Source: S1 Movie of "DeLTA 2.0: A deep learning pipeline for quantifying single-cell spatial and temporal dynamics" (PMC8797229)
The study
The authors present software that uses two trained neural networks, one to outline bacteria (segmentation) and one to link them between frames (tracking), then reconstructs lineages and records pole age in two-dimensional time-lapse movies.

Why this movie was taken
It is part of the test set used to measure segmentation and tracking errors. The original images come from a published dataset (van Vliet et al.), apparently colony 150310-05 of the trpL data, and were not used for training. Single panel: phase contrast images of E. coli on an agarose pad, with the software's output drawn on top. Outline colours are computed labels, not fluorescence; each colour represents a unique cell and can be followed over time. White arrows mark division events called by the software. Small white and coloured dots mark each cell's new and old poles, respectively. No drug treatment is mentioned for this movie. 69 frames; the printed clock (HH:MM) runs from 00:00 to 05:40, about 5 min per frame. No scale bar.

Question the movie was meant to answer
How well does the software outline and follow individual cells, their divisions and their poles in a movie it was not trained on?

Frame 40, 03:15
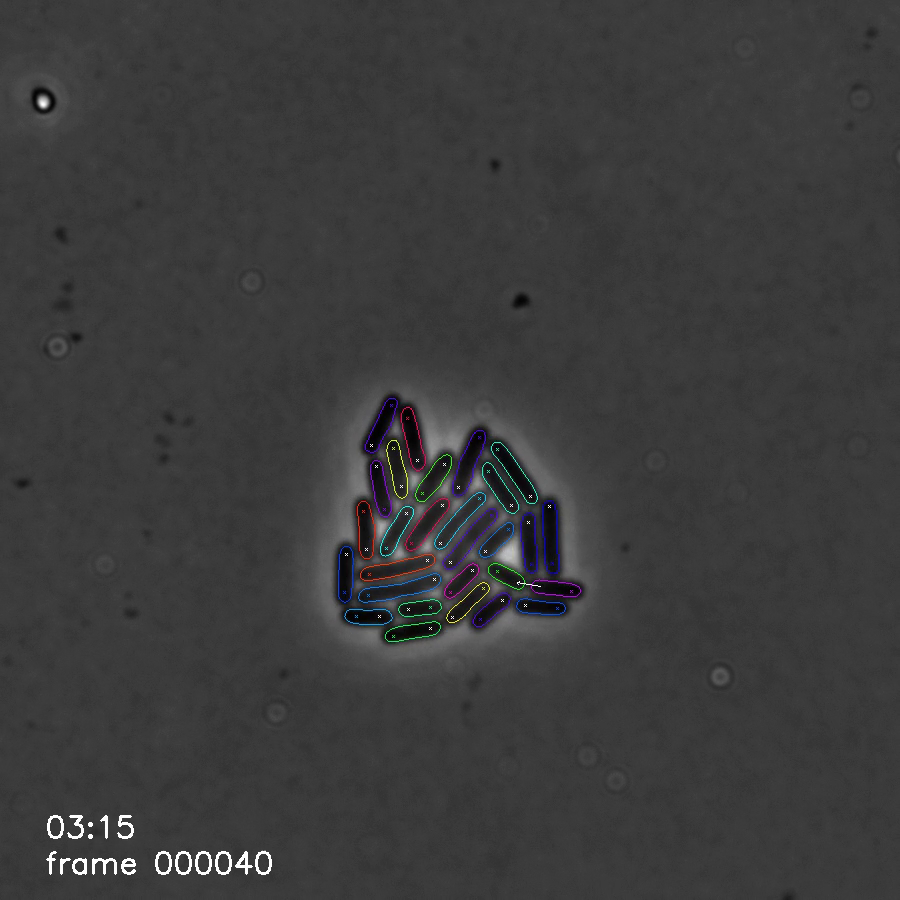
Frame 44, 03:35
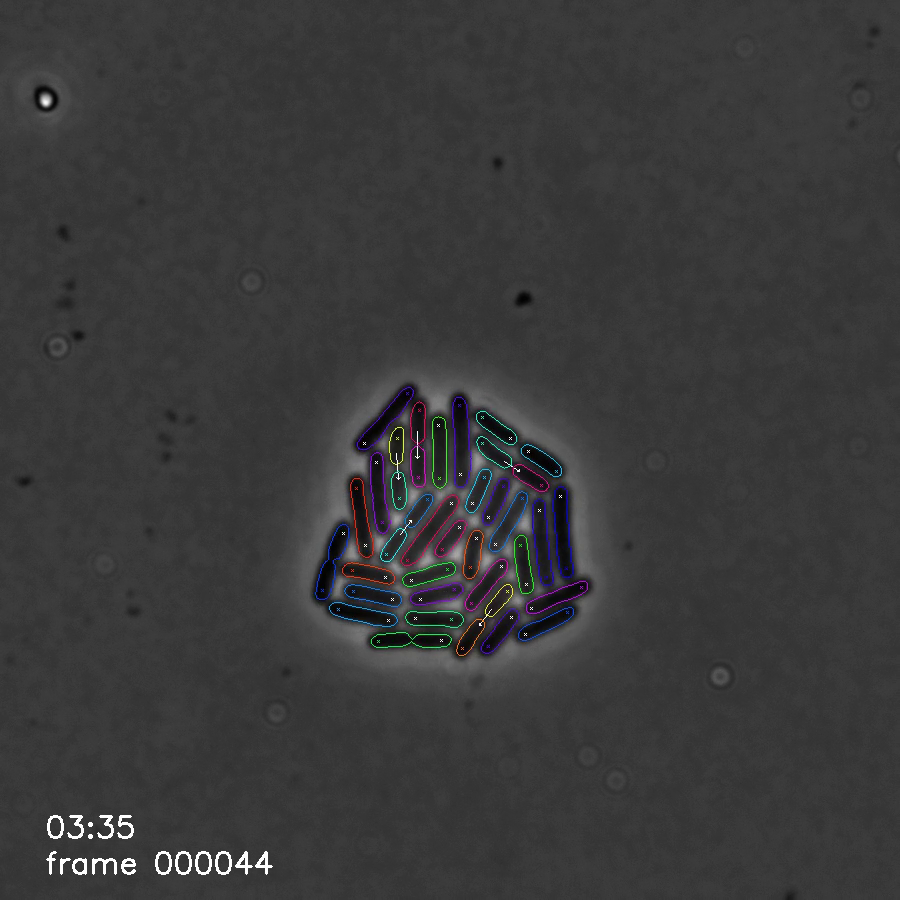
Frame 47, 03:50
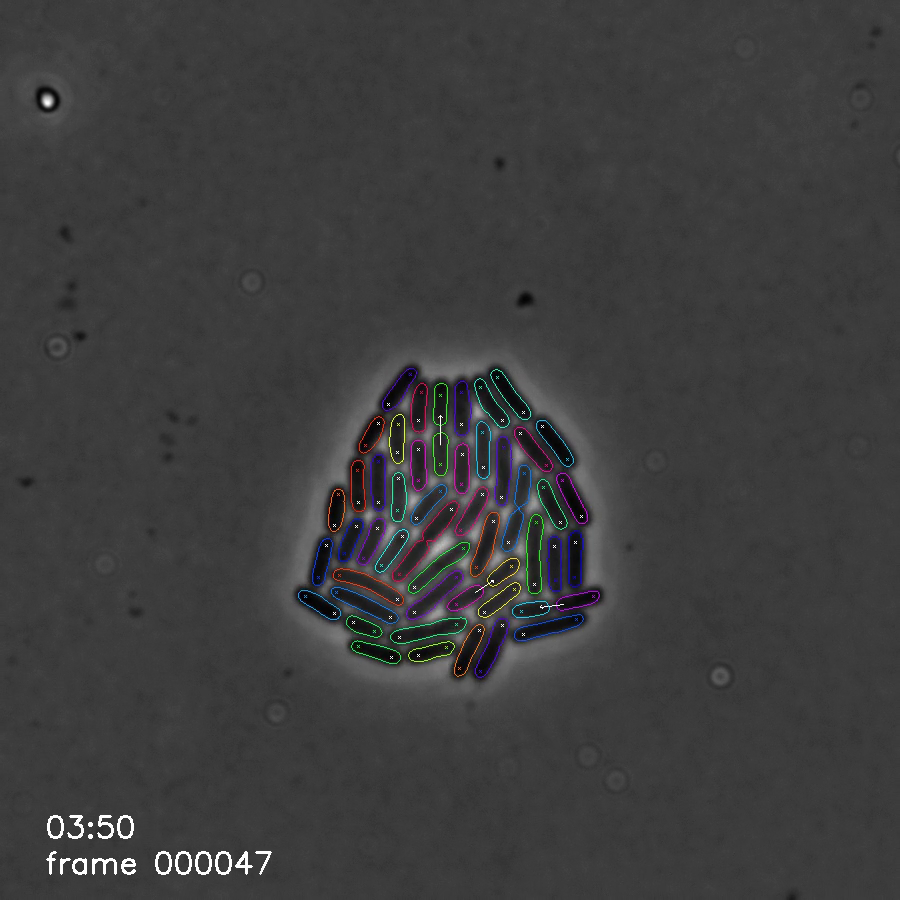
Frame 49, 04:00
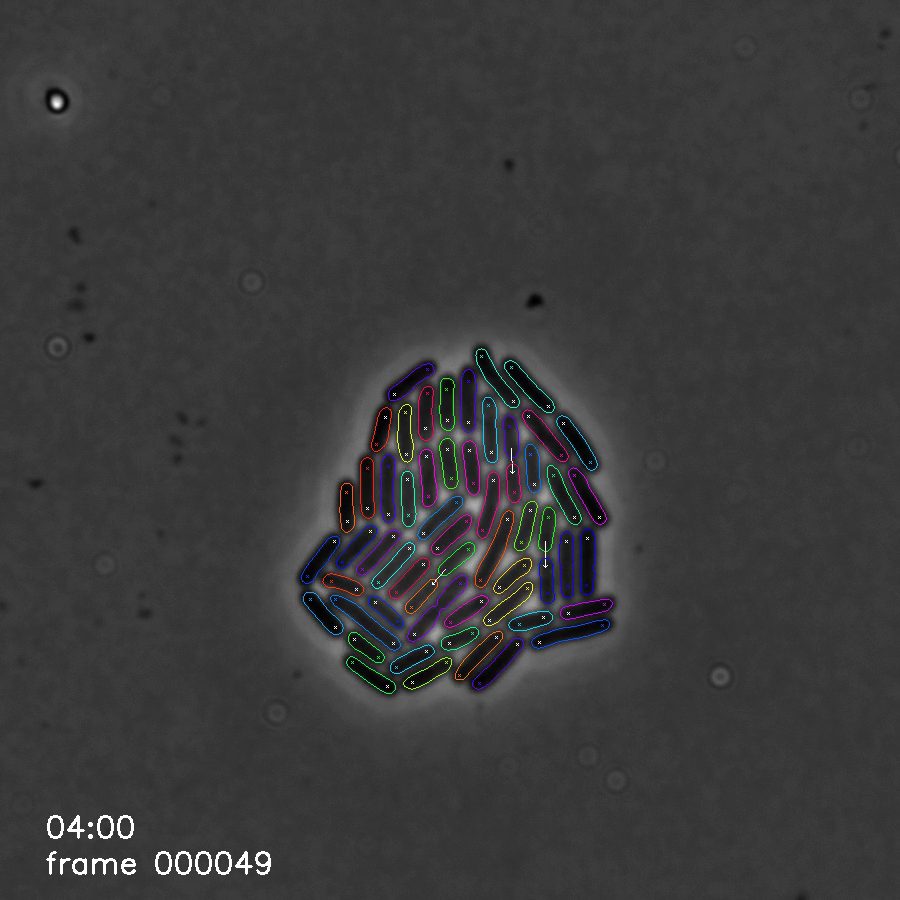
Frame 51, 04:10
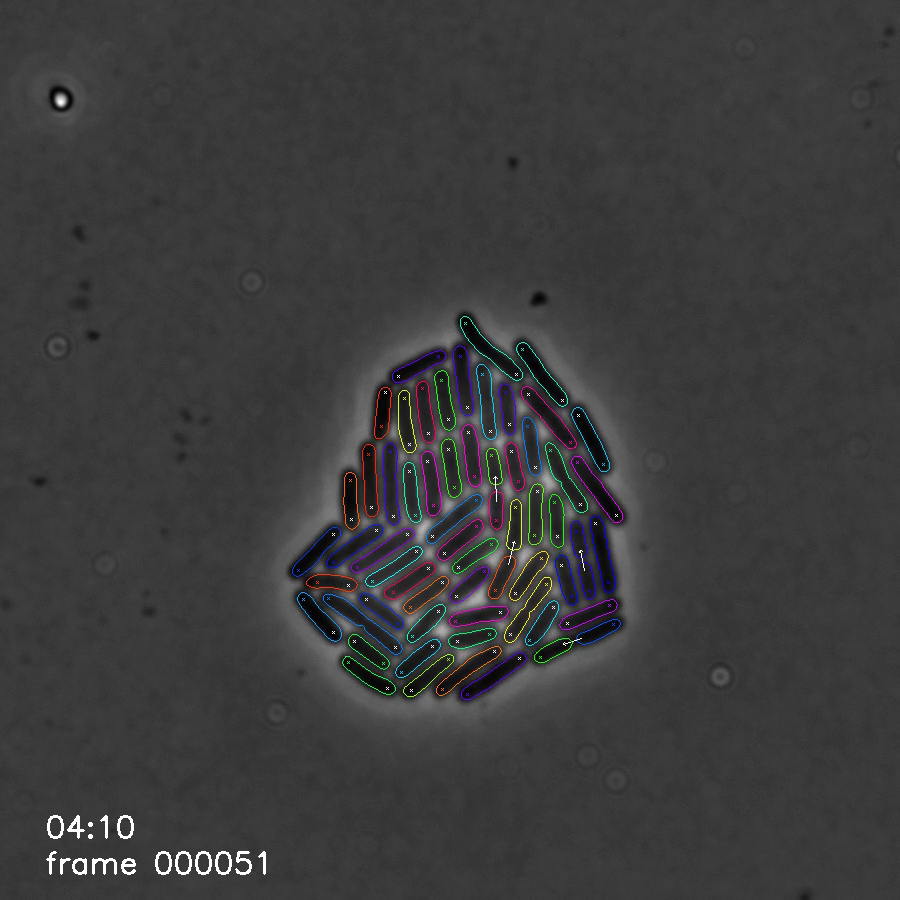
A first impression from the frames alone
Two sisters on the open rim have cycles of about 70 and at least 80 min while the colony doubles in about 46 min. The frames show this mother split at 03:00. One daughter stays a single outline through 04:00 and is called divided at 04:10. The other still looks like one cell at 04:20. By eye on the reduced sheets, the first lengthens only about 1.8-fold from 03:00 to 04:00, and the second about 1.6- to 1.7-fold. A cell born just above them at 03:15 divides by 03:50. Rim cells have free space and the best nutrient access, so crowding or starvation should not pick them out. Inference: both sisters inherited a slow-growth state from their mother (for example damage or a low metabolic state), or adhesion or local pad conditions slow that corner. The notes treat the rim as a group and do not single out this slow pair.

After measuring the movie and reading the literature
Two slow sister bacteria at the colony rim
Two sister bacteria at one rim corner of a single E. coli colony really did grow about 40% more slowly than their contemporaries and took 70 and 85 minutes to divide, but sisters tend to share growth speed throughout this colony and such short-lived family likeness is already known.

The cause of the slow pair cannot be tested in this movie: there is one colony, no reporter and no perturbation. The slow growth itself is real. The lowest right-hand rim cell divides at 03:00, and each daughter keeps a single unbroken outline until its own division at 04:10 (outer) and 04:25 (inner), giving cycles of 70 and 85 minutes. They lengthened at 0.63 and 0.55 per hour, and area agrees. They are the two slowest of 15 in their birth cohort and of the seven rim cells in it.

They are less exceptional against the whole colony. Of 108 complete cycles born in frames 28-52, ten lasted at least 70 minutes. Corrected for birth time and exposure, they rank second slowest of 131 sister pairs, behind a pair in the interior. Two sisters would take the bottom two places in their cohort 7% of the time by chance, and this pair was chosen after the fact.

The better half of the first reader's interpretation is a state shared through the mother. Corrected for birth time and exposure, sisters correlate at 0.38 (131 pairs), while distantly related touching cells do not (0.04, 347 pairs). Mothers and daughters correlate at 0.42 (n = 260), and cells touching the slow pair grew at 0.89-1.21 per hour. But the memory is short: first cousins correlate at only 0.09 (207 pairs), the inner line soon recovered, and the mother's own cycle was a normal 45 minutes though her rate, 0.84, was below the median.

Two parts do not hold. The rim is not the favoured place: exposed cells grew more slowly overall (clustered interval excludes zero), though only one of five cohorts shows it alone. That would explain about a third of the deficit, by inference. Founder-pole ageing does not explain the pair, since the new-pole sister is the slower; across 132 pairs old-pole and new-pole sisters differ by -0.014 per hour, p = 0.38, with pole assignments agreeing with the drawn marks in 215 of 224 divisions. A weak negative trend with old-pole count remains.

The source paper does not report the pair. The nearest known work, PMC7932692, shows that sister E. coli share cycle time beyond what neighbours share; positive mother-daughter growth correlations are general, and pole effects in microcolonies are about 2%. S2 has no free rim. I put a short-lived shared state, with a rim contribution, at about 60%. This is a well-measured ordinary case.

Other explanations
1. Rim position or corner (adhesion, pad contact, optics) as main cause, about 0.25. For: the exposure effect above; the first reader's premise that the rim is the best place is not borne out. Against: the other 5 of 7 cohort rim cells grew at 0.95-1.06, cells touching the pair grew normally, and the inner line recovered to 0.81 at exposure 0.53. A very local effect on these two outermost cells is not excluded, since they have almost the same place.
2. Old-pole ageing as main cause, about 0.07. For: the outer line slowed over successive old-pole inheritances, 1.12, 1.06, 0.84, 0.63, 0.62, 0.47 (last incomplete); the regression on old-pole count leans negative (-0.014, clustered CI -0.031 to 0.001; -0.019 +/- 0.009 in the earlier unclustered fit). Against: the new-pole sister is slower still, and old-minus-new sister difference is -0.014 per h, p = 0.38, 132 pairs. The pole assignment was checked against the drawn marks: 215 of 224 divisions agree, and all 5 of the outer line. This sample is too small to see the roughly 2-5% effect in print.
3. Tracking or segmentation artefact, under 0.03: unbroken outlines, smooth lengths, area agrees.
4. Damage or aggregates shared by both sisters: one possible form of the state; untestable in outlined phase contrast.
5. Post hoc selection: real, see the 7% figure; it bears on the interest of the pair, not on the measured rates.

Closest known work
Nearest: PMC7932692 (Vashistha 2021 eLife; passages opened). E. coli sisters share cell-cycle time for several generations (half-life about 4.5), about 3.5 times longer than neighbours, and growth rates of sisters persist together. Same: sister likeness beyond neighbourhood. Differs: microfluidic 'sisters machine', not a colony rim; memory there is longer than the near-zero cousin correlation here.
PMC6077223 (Front Microbiol 2018; passages opened): positive mother-daughter growth-rate correlation in every dataset examined, microcolonies included. Same as r = 0.42 here.
PMC546039 (Stewart 2005; passages opened): in microcolonies old-pole sisters grow about 2.2% slower. Differs: far too small, and here the new-pole sister is the slower.
PMC8797229 (source; opened): pole-age effect dominated by one generation back.
PMC6792439 and PMC11578582 (abstracts only): old-pole ageing; ribosomes denser in new daughters.
The van Vliet paper behind the images was not found in the search and was not read; it may treat rim and lineage in this very colony.
Left as new: only the description of this pair, and a modest slower-rim trend in one colony for which I found no direct match in print in ten searches.

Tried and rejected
First segmentation lost cells whose outlines were cut by white division arrows; fixed in a check. Neighbour test with a 9 px cutoff found no neighbours, not even the sister; rerun at 17 px, where the sister is found. The a check relation class left cousins among 'non-relatives'; redone by genealogy in a check. A rim score from distance to edge was too strict late in the movie and was replaced by exposed perimeter. One apparent sister pair at 0.11-0.13 per h was treated as a tracking error and dropped from the final correlations. Sisters with both cycles complete gave r = 0.66 (90 pairs), but keeping only finished cycles selects on rate, so the 0.48 is used. Rim-versus-interior medians within five cohorts: p = 0.27, 0.054, 0.42, 0.12, 0.005, so only the last (frames 53-58, 0.83 against 0.92) is significant alone. S2 was not measured.

